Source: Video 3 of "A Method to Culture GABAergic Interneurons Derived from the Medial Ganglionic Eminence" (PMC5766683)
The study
The authors set up protocols to dissociate and culture cells from the medial ganglionic eminence (MGE) of E14.5 mouse embryos, the source of many cortical and hippocampal GABAergic interneurons, and to follow their migration and differentiation in vitro.

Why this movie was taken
As an example of using the cultures to compare genotypes, the authors filmed random migration of cells from wild-type mice (a separate movie) and from mice lacking the small GTPase Rac3. This file is the Rac3 knockout, according to its caption and file number; no label in the frames confirms it. Cells were plated on glass coverslips coated with Matrigel and filmed at day 2 in vitro, at 37°C with controlled CO2. Single panel, phase contrast, 20x objective, no fluorescent marker. About 9 min per frame, 76 frames; the paper describes 14 h recordings, so this file may be a shorter part. No clock or scale bar is visible in the frames shown.

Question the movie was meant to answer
Do Rac3 knockout MGE-derived cells move on Matrigel, and if so how, in terms of speed, path and cell shape?

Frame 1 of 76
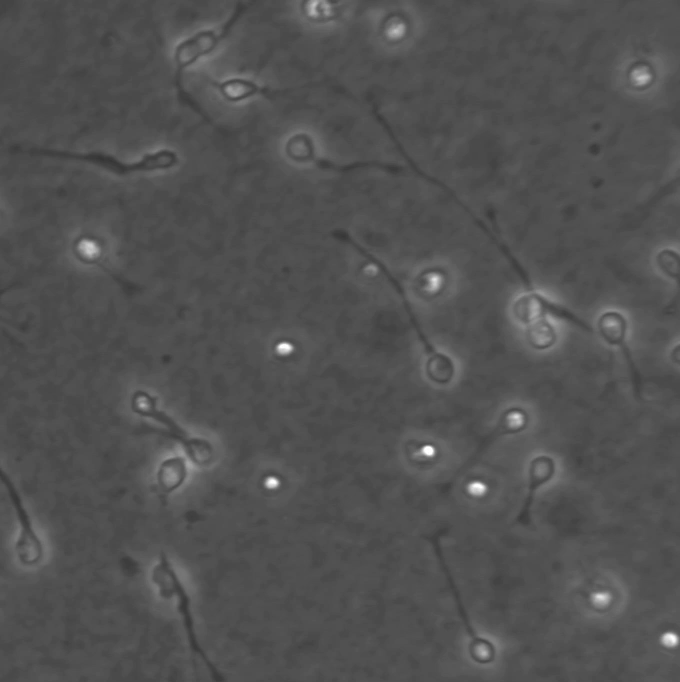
The cells are young neurons from the embryonic MGE, mostly future GABAergic interneurons, two days after plating on Matrigel, a laminin-rich matrix that integrins can grip. In other work, such cells migrate in a saltatory two-step cycle: a leading process with a growth cone extends and explores, a swelling carrying the centrosome moves forward from the soma, and then microtubule pulling and actomyosin contraction at the rear bring the nucleus up in a jump. Turning often comes from branching of the leading process or from growing a new one at the opposite pole. Rac GTPases drive the actin assembly that helps protrusions form and adhere. Rac3 is largely neuron-specific, but Rac1 is still present and partly redundant with it (PMC4174739), so the movie asks what motility remains without Rac3.

Already the knockout cells are polarized: many have an oval soma with one long, thin process, several ending in a small dark widening that is probably a growth cone, and a few have processes at both poles. Rac3 is therefore not required to build this shape. Some cells touch, including a trio whose processes overlap. At least two of the bright bodies carry a faint process, so brightness alone does not mean a cell has lost polarity; it may only lie at another height. The small, compact, very bright bodies without a process are probably poorly attached or dying. One frame cannot show which polarized cells are moving, or in which direction.

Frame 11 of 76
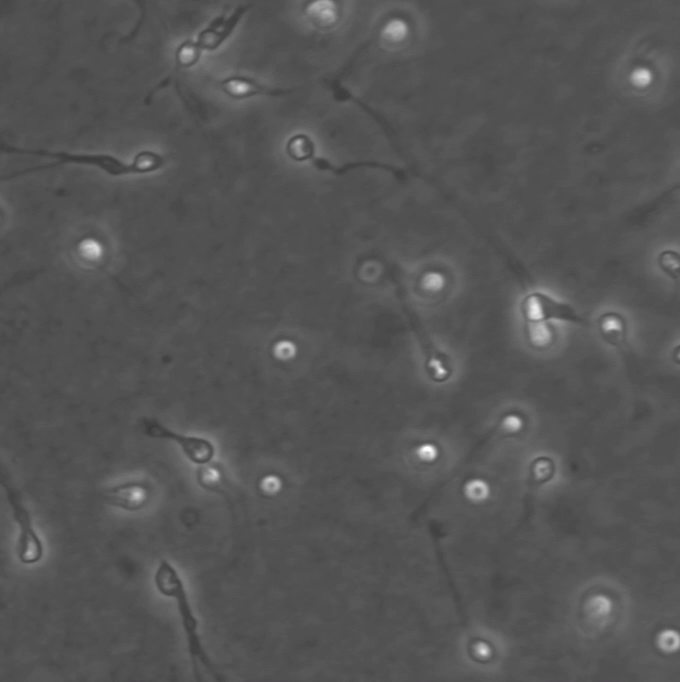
Rac3 knockout cells can move and can rebuild polarity, but over these roughly 90 minutes only a few do so strongly. In the trio, the cell with its process toward its neighbour brings its soma along that path within about three frames, overlaps the neighbour, and by the end two somata separate. The neighbour seems to keep its place and opposite-pointing process while the mover emerges on the far side; crossing is more likely than a bounce, though the overlap hides identities. The third cell leaves, curls, rounds up, then grows a new process away from the pair. Rounding can therefore be a temporary loss of polarity; general brightening is partly focus drift.

Elsewhere, protrusion and soma movement are uncoupled: one very long process advances its growth cone, and another withdraws its tip, while their somata stay put. Those cells are exploring without pulling the nucleus forward, probably because traction or rear contraction is not engaged. Without the wild-type comparison, this cannot be blamed on Rac3 loss.

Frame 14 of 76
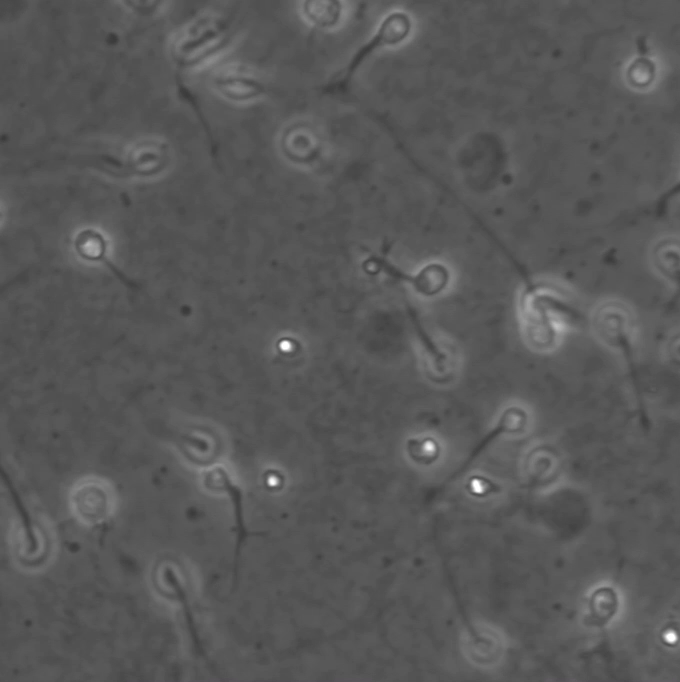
The apparent wholesale change in cell shape between the first two frames is a refocus. It shows that several bright bodies are polarized cells lying at another height, probably within an uneven Matrigel layer. At least four have a clear process, so more of the knockout population is polarized than the earlier focus revealed. A few compact, refractile bodies still show no long process and remain candidates for unattached or dying cells.

After the refocus, the trio's departed third cell is the clear mover. It continues away from the pair, bends, shortens and rounds up again within about 20 minutes, leaving only a short process. Its polarity looks unstable, probably because adhesion or the leading-process cytoskeleton is not sustained. The lower cell of the pair stays put while its process sends out a side branch and a thin tip extension; another cell's growth cone fans out, then narrows. Actin-based exploration therefore persists without Rac3, possibly through Rac1, while most somata barely advance.

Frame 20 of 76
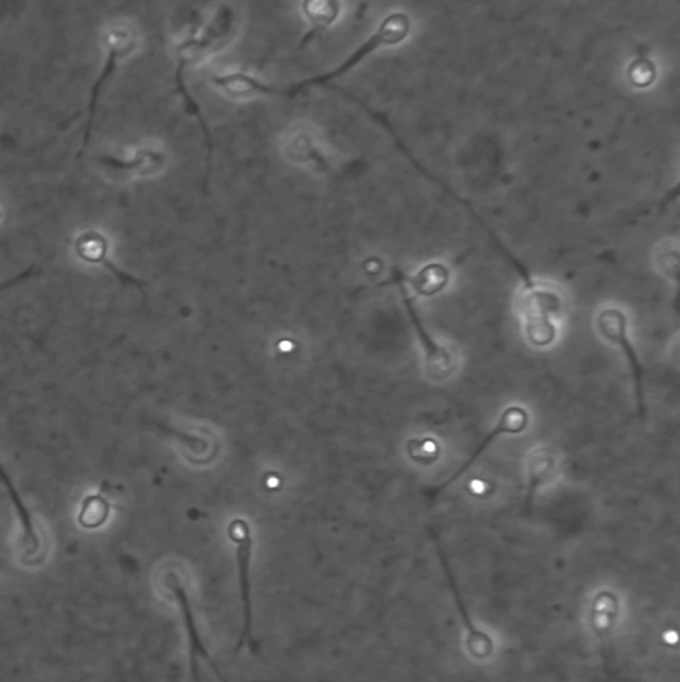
Rac3 knockout cells can complete the two-step migration cycle. The pair's lower cell first loses its side branch and keeps one leading process. A swelling then appears at its bend, ahead of the stationary soma, and within one frame (about 9 min) the soma jumps roughly two cell lengths along that process, leaving a short trailing remnant. The soma then nearly pauses while the growth cone advances and forks. Swelling before jump fits centrosome advance followed by nuclear translocation, though neither organelle is visible. The exploring process seen earlier thus belonged to a cell between jumps.

The trio's third member, rounded nearby, extends a thin process and loses it by the next frame, turning lobed and then compact. This could be failed repolarization, or blebbing before death.

Another cell appears at the upper edge behind a long process. In the right-hand cluster, a cell pulls in the process it had pointed at its neighbour, within one frame and without moving its soma. Elsewhere, processes lengthen or shorten while most somata hold position, so jumps remain rare and unsynchronized.

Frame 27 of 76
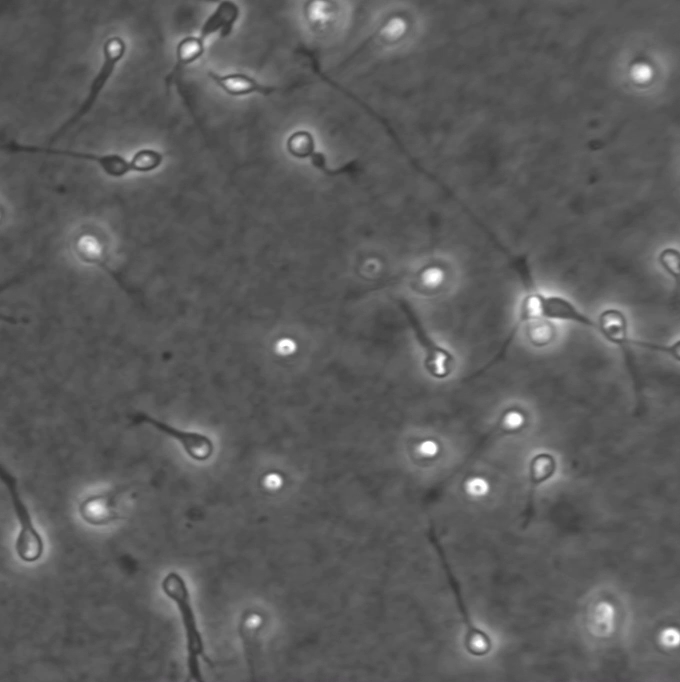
The trio's former lower cell migrates by repeated jumps, showing that a Rac3 knockout cell can run the cycle again along one path. A swelling lies just ahead of its soma at first. Within one frame (about 9 min) the soma advances roughly two cell lengths into its leading process, holds nearly still for about half an hour, then takes a shorter step in the same direction. This pause-and-jump rhythm fits episodic nuclear translocation; in other work, control MGE interneurons pause about 31 min between translocations (PMC7642122), so this cell's rhythm is not unusual.

In the right-hand cluster, the cell that had pulled in its process rebuilds it: a broad swelling forms at its base and the process again reaches its neighbour, then apparently passes it, while the soma barely shifts. Two other polarized cells also have swellings ahead of nearly stationary somata; they may be poised to jump, though refocusing helped reveal them.

The trio's rounded cell puts out a thin process, loses it, then extends a ragged fan on another side. Repeated failed repolarization now seems likelier than imminent death, which is not excluded.

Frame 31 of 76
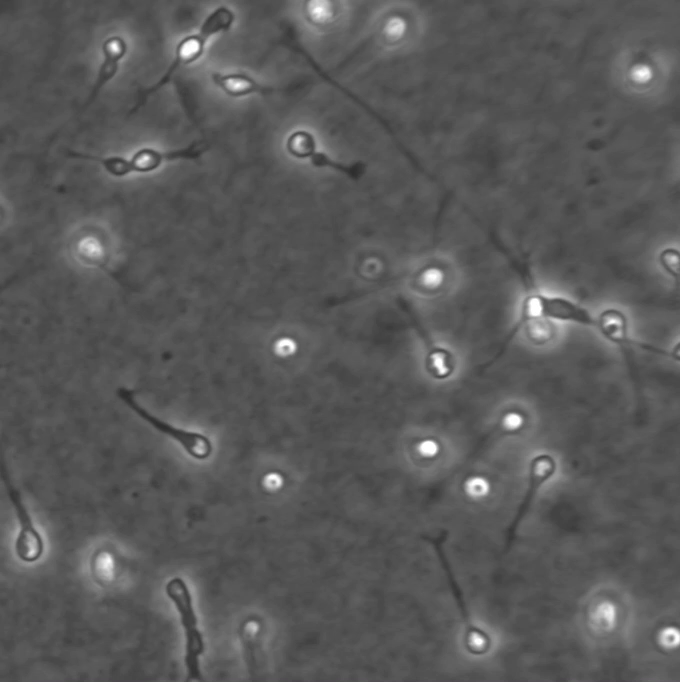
Rac3 knockout cells can reorganize their polarity quickly without moving the soma. In the upper left, a cell whose soma sits behind a swelling withdraws much of its long leading process, mostly within about 9 min. By the next frame it has grown a new process from the opposite pole, which then lengthens and forks. This looks like the start of a reversal, but the swelling stays on the old side, so the centrosome, if it is there, has probably not switched and the soma has not followed. I should not have taken a swelling as a sign that a jump is near.

Several other cells lengthen their processes over stationary somata, while one develops a swelling ahead of its soma. Protrusion therefore remains active without Rac3, perhaps through Rac1.

The rounded cell loses its fan, then shifts in two bursts, the larger more than one diameter in one frame, without a sustained leading process. Blebbing motility or loose attachment could explain this; it is not clearly two-step migration.

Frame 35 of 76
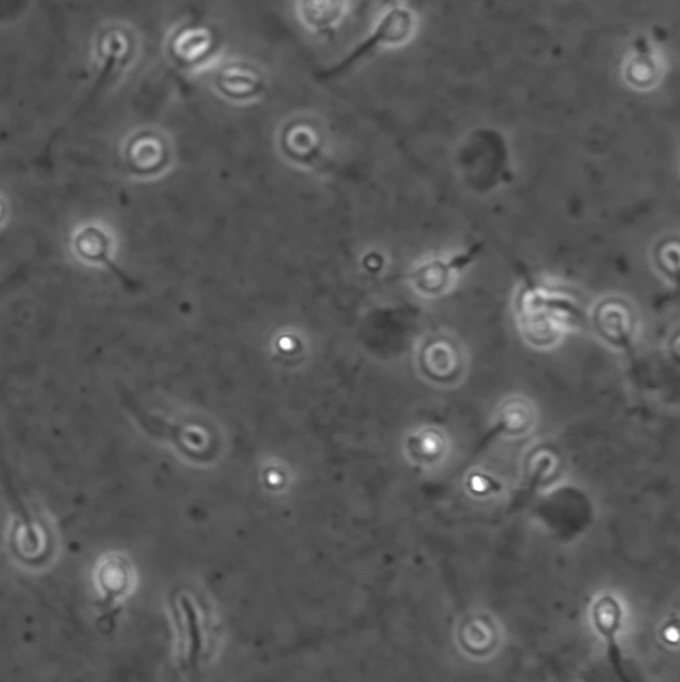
Rac3 knockout cells keep building and dissolving the intermediate stages of the migration cycle, and few complete it. The clearest case is the trio's former upper neighbour, left of centre. Its growth cone forks and pulls back slightly, then one tip wins and extends, and by frame 34 a swelling has moved into the process, joined to the stationary soma by a thin neck. That could be centrosome advance; the soma has not followed by frame 35.

Two other swellings lead nowhere. In the upper-left bipolar cell, the swelling disappears while the soma stays put and both processes remain, so the possible reversal is unresolved. A lower cell forms one and loses it within about 18 minutes. Such swellings may be cytoplasm shifting transiently, without nuclear pulling.

The trio's former lower cell is the one that completes the cycle again. After holding at the bottom edge for nearly an hour, it jumps nearly two soma diameters in one frame along its process and then leaves the field, still on the same heading. So the same knockout cell makes its fourth forward step in under two and a half hours.

Frame 35's apparent rounding is a refocus. It shows processes on several bright bodies, including a short forked one on the trio's rounded cell, while a few compact bodies still lack any long process.

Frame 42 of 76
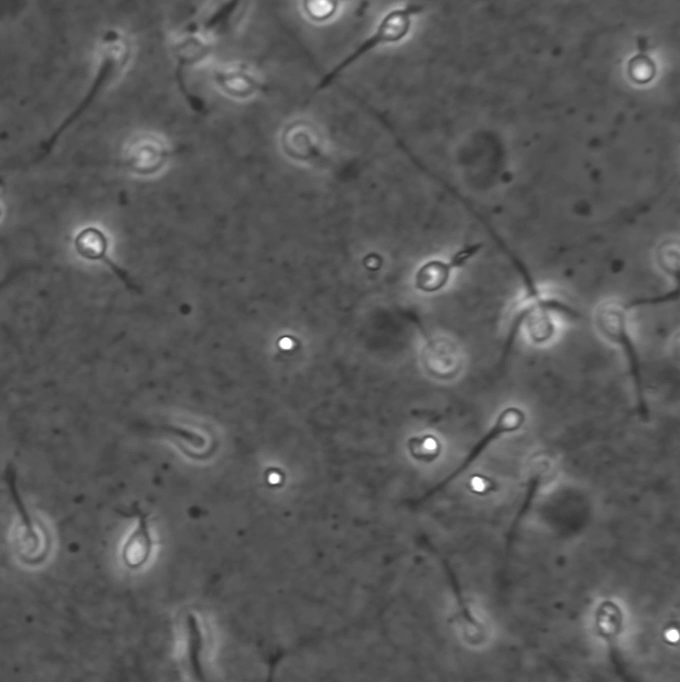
Rac3 knockout cells can form a front at the opposite pole, but here the soma moves before the new front exists. The trio's rounded cell loses its short forked process within about one frame and rounds. Its soma then shifts about one diameter toward the opposite side in a single frame, with no process visible on that side. Only about 20 minutes later does a process emerge there. It bears a broad growth cone, then thins, swings and ends in a branched tip as the soma becomes pear-shaped. A leading process pulling on the nucleus therefore does not explain the shift; recoil after release of the old adhesion, or blebbing, fits better. Actin protrusion then re-forms on the new side. Whether the centrosome moved is not visible.

The left-of-centre cell's process shortens, then re-extends at a new angle over a nearly stationary soma, so that cell turns without advancing and its earlier swelling brings no jump. At the right edge, a process reaches a neighbour, whose soma holds still.

Late refocusing exaggerates the lengthening but reveals processes on more bright bodies, so polarized cells are more numerous than the previous focus showed.

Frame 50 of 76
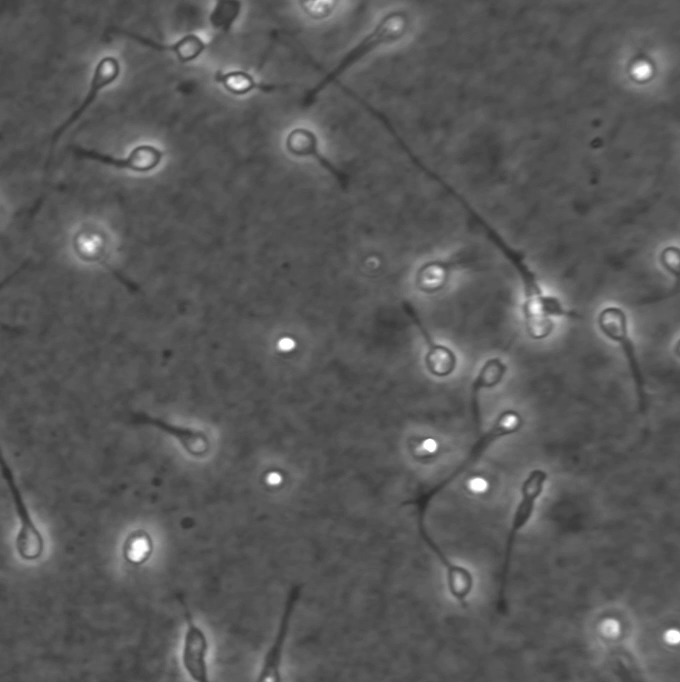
Rac3 knockout cells now migrate more productively. One separates from the right-hand cluster: an elongated body appears below it, and a rounded soma follows behind a bent leading process, about two cell lengths away in roughly an hour. The process reaches a neighbour's process by the end, so cell contact does not prevent departure.

Below, another cell's process meets that neighbour's growth cone within the first few frames and stays in contact. About half an hour later its soma becomes hourglass-shaped, then compact farther forward with a short tail, an advance of at least one diameter mostly within 20 minutes. This fits the nucleus being pulled or squeezed forward. The contacted cell's growth cone branches and a swelling forms near its stationary soma; contact guidance is possible but unproven. A third cell creeps forward behind a swelling that persists throughout.

The trio's rounded cell changes its protrusions, then rounds and loses its process; its soma drifts forward and back again, without net advance. The front it had formed at the opposite pole was not stabilized, perhaps because adhesion failed.

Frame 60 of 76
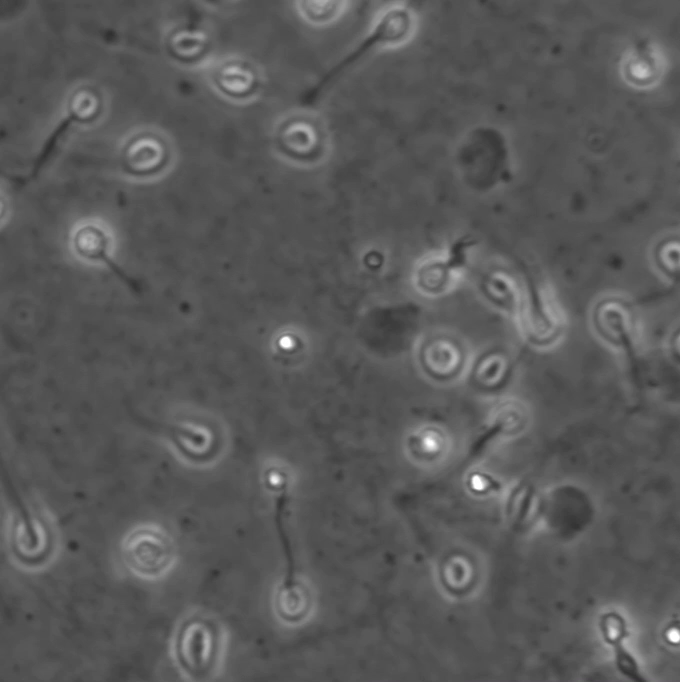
Rac3 knockout cells do complete polarity reversals with nuclear movement. In the right-hand cluster, the short outward-facing process withdraws over about 45 minutes while a thin process grows from the opposite side. It thickens and a swelling forms at its base. Between frames 58 and 60 a soma separates from the cluster along it, by roughly one diameter. This order fits new adhesion and centrosome reorientation preceding nuclear movement, although overlapping somata leave the cell's identity uncertain.

Three other cells jump at the start. The upper-left cell advances 1.5 to 2 soma diameters within about 18 minutes, then holds for over an hour. At the bottom edge a soma follows its process into the field by a similar step, near where the serial jumper left, so it may be that cell returning; it then creeps while its growth cone extends up to a compact body. The cell that had crept behind a lasting swelling draws its soma about one diameter into that swelling within one frame, leaves a rod-like tail, then stalls. The contacted neighbour's new swelling gains no soma. Frame 60's rounding is a refocus; it reveals processes on further bodies, including a clearly polarized cell at lower right.

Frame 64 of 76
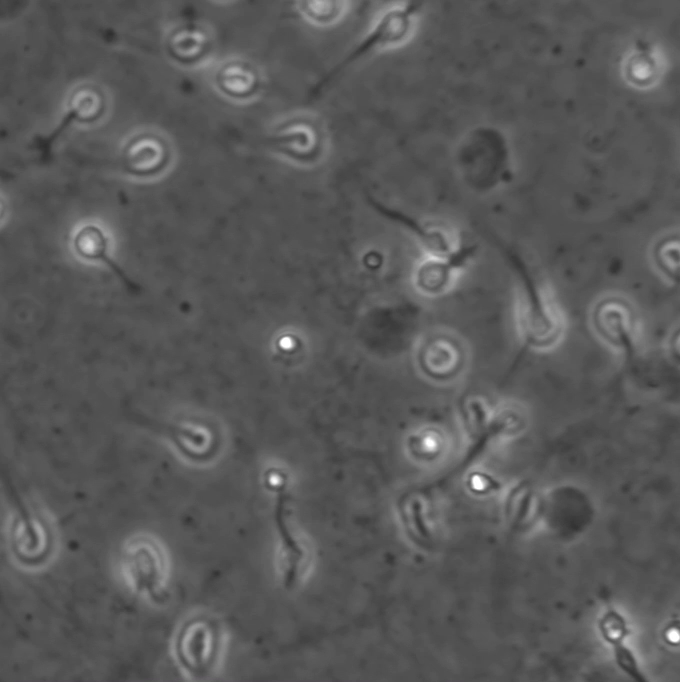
Four Rac3 knockout somata now advance within about 36 minutes, so the migration cycle is running in several cells at once, though each jump comes at its own time. The second soma to leave the right-hand cluster, the one that reversed, sends a process to its neighbour's growth cone, then jumps more than one diameter within about 9 minutes and overlaps it. A long, thin process emerges on the far side and thickens as the soma follows, while the neighbour stays put. Contact therefore did not stop this cell, and its reversal has become sustained migration.

Below, a cell's process thickens at its base before its soma elongates and jumps about 1.5 diameters, then slows, as expected if traction builds before rear contraction pushes the nucleus. The cell near the compact body finally follows its process, keeping a short tail. The first soma to leave the cluster, paused beside it for over an hour, creeps and then jumps along its process toward the cell it had been touching. Elsewhere, the upper-left cell shortens its process and broadens the growth cone without soma movement, and the trio's rounded cell again swaps short processes without advancing.

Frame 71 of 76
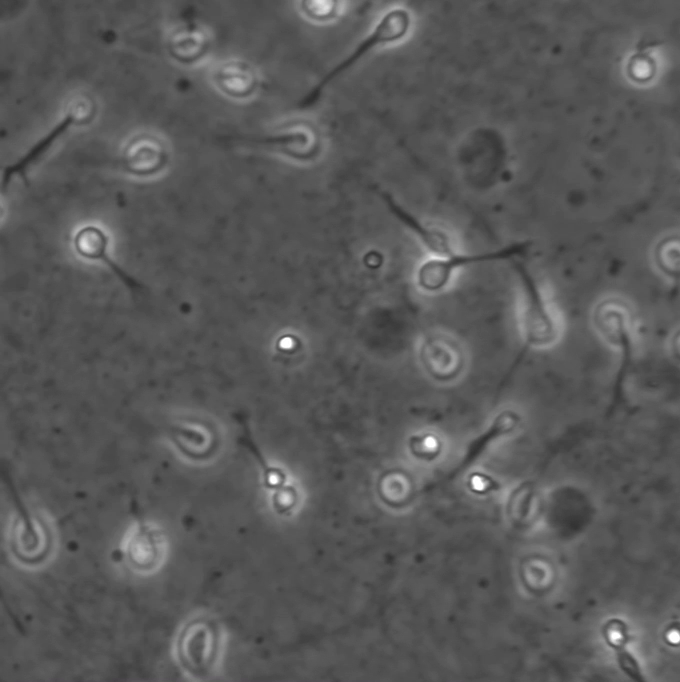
Migrating Rac3 knockout cells now pass neighbours without losing direction. The cell below the compact body first sends a new process past it, visible by about 18 minutes, while its soma barely advances. The soma then jumps roughly two diameters in about 9 minutes, stopping against the body. Established far-side traction followed by nuclear translocation would explain this order.

The first cell to leave the right-hand cluster makes the fastest run. Its soma overlaps one polarized cell for about 20 minutes, lies beside a second in the next frame, is beyond that one a frame later, and then rounds and stops: about six diameters in under half an hour if it is one cell. That second cell loses its long process during the passage, so an exchange, in which the resident left and the newcomer stayed, is not excluded. Another soma shifts by nearly two diameters, then rounds and stops.

The round neighbour that the reversed cell had overlapped extends its short process two diameters, across the process of the cell still in the cluster, without moving its soma. The upper-left cell likewise re-extends and forks its growth cone, so its earlier shortening was temporary. The trio's rounded cell swaps sides again, still failing to stabilize a front.

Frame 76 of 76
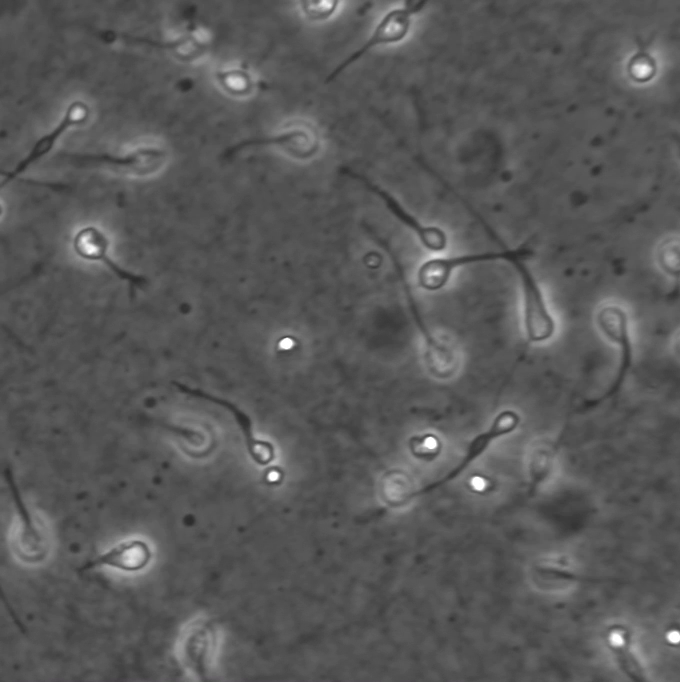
Knockout cells still run the cycle as the movie ends. The soma halted against the compact body was only paused: its process lengthens, the soma stretches and rounds up again, and the process tip swings to the side. Within one frame the soma then reappears about a diameter beyond the body, behind a swelling at the bend. The body stays put, so the cell probably squeezed past and turned by steering its growth cone.

At the site of the fast crossing, the cell left in place reverses. A process on the side opposite the one held there for hours thickens, and in the last 9 minutes the soma jumps about two diameters along it, trailing a short tail. If this is the original resident, it is a full reversal with nuclear movement; if it is the newcomer, it has turned back. The soma that ran past and stopped puts out a new thin process by the last frame.

Elsewhere, exploration precedes any nuclear movement: a cell below the cluster more than doubles its process over about half an hour, and the upper-left cell gains a swelling, both with nearly stationary somata. The trio's rounded cell rounds twice between protrusions and ends with one tapered process, its stability untested.

Rac3 is therefore dispensable for polarity, turning and saltatory migration here. Whether its loss changes speed or how long polarity lasts needs wild-type tracks.

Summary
Embryonic interneurons move by extending an actin-driven leading process and then bringing the nucleus up in jumps. In other work, this needs microtubule pulling and actomyosin contraction. Over about 11.3 h, the Rac3 knockout cells kept protruding, while soma movement was episodic and uneven. By 1.5 h, members of a trio had separated or crossed. Between about 2.3 and 4.7 h, one trio member showed the cycle most clearly: four forward steps on one heading, covering about eight soma diameters, two of them preceded by a swelling, with pauses of half an hour or more, until it left the field. In other cells from 4 to 6 h, many processes forked, withdrew or switched poles without lasting soma advance. After about 6.3 h, more cells advanced. Two somata left the right-hand cluster, the second, by about 9 h, after an apparent reversal. Four somata moved between 9 and 9.5 h, and others passed neighbours, turned or reversed up to the end. About half of the polarized cells in view, at least eleven, ended within roughly one diameter of where they began. Refocusing repeatedly hid or revealed processes, so apparent changes in the number of polarized cells are unreliable.

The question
Partly answered. Rac3 knockout cells do move on Matrigel, mostly by jumps of roughly one to two soma diameters within 9–18 min, separated by pauses of half an hour to over an hour (frames 16–32, 50–64, 64–76). Control MGE interneurons pause about 31 min between translocations elsewhere (PMC7642122). Paths include straight runs, turns by process steering and probable reversals (frames 50–60, 72–76). Moving cells usually have an oval soma and one long process, often with a swelling ahead of the nucleus; some are bipolar or round up temporarily. The wild-type movie also shows swellings followed by jumps, and cells that hold position throughout, so neither is special to the mutant. One wild-type cell covers about twelve diameters in 3 h, but single cells cannot establish a speed difference. Absolute speed cannot be given without a scale bar, and 9 min sampling blurs jumps. Compensation is plausible: Rac1 and Rac3 are partly redundant in interneurons (PMC4174739). Any defect requires tracking many cells in both movies.

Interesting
First, swellings do not reliably predict jumps: some preceded them (frames 16–21, 50–51), while others vanished (frames 31–35). Centrosome advance may be insufficient without rear contraction, or some swellings may be only cytoplasm. I am fairly sure of the observation, not the cause. Labelling centrosome, nucleus and myosin II at one frame per minute would test this.

Second, cells apparently pass neighbours or a compact body without turning back (frames 60–76). The passage of the compact body is clear; in the fastest crossing (frames 66–69) the two cells could have exchanged places. This could mean weak contact repulsion, which might depend on Rac3 or be normal for these cells. Sparse fluorescent labelling and collision scoring in both genotypes would help.

Third, the trio's departed member repeatedly rounds and swaps fronts (frames 2–76). Its largest shifts came without a sustained leading process (frames 30–31, 36–37), and over the last six hours it made no net advance. Others keep a process for hours without moving. Front stability and nuclear traction may be separate limits, possibly involving adhesion. This rests on few cells. Paxillin imaging, laminin dose series and Rac3 re-expression would test it.

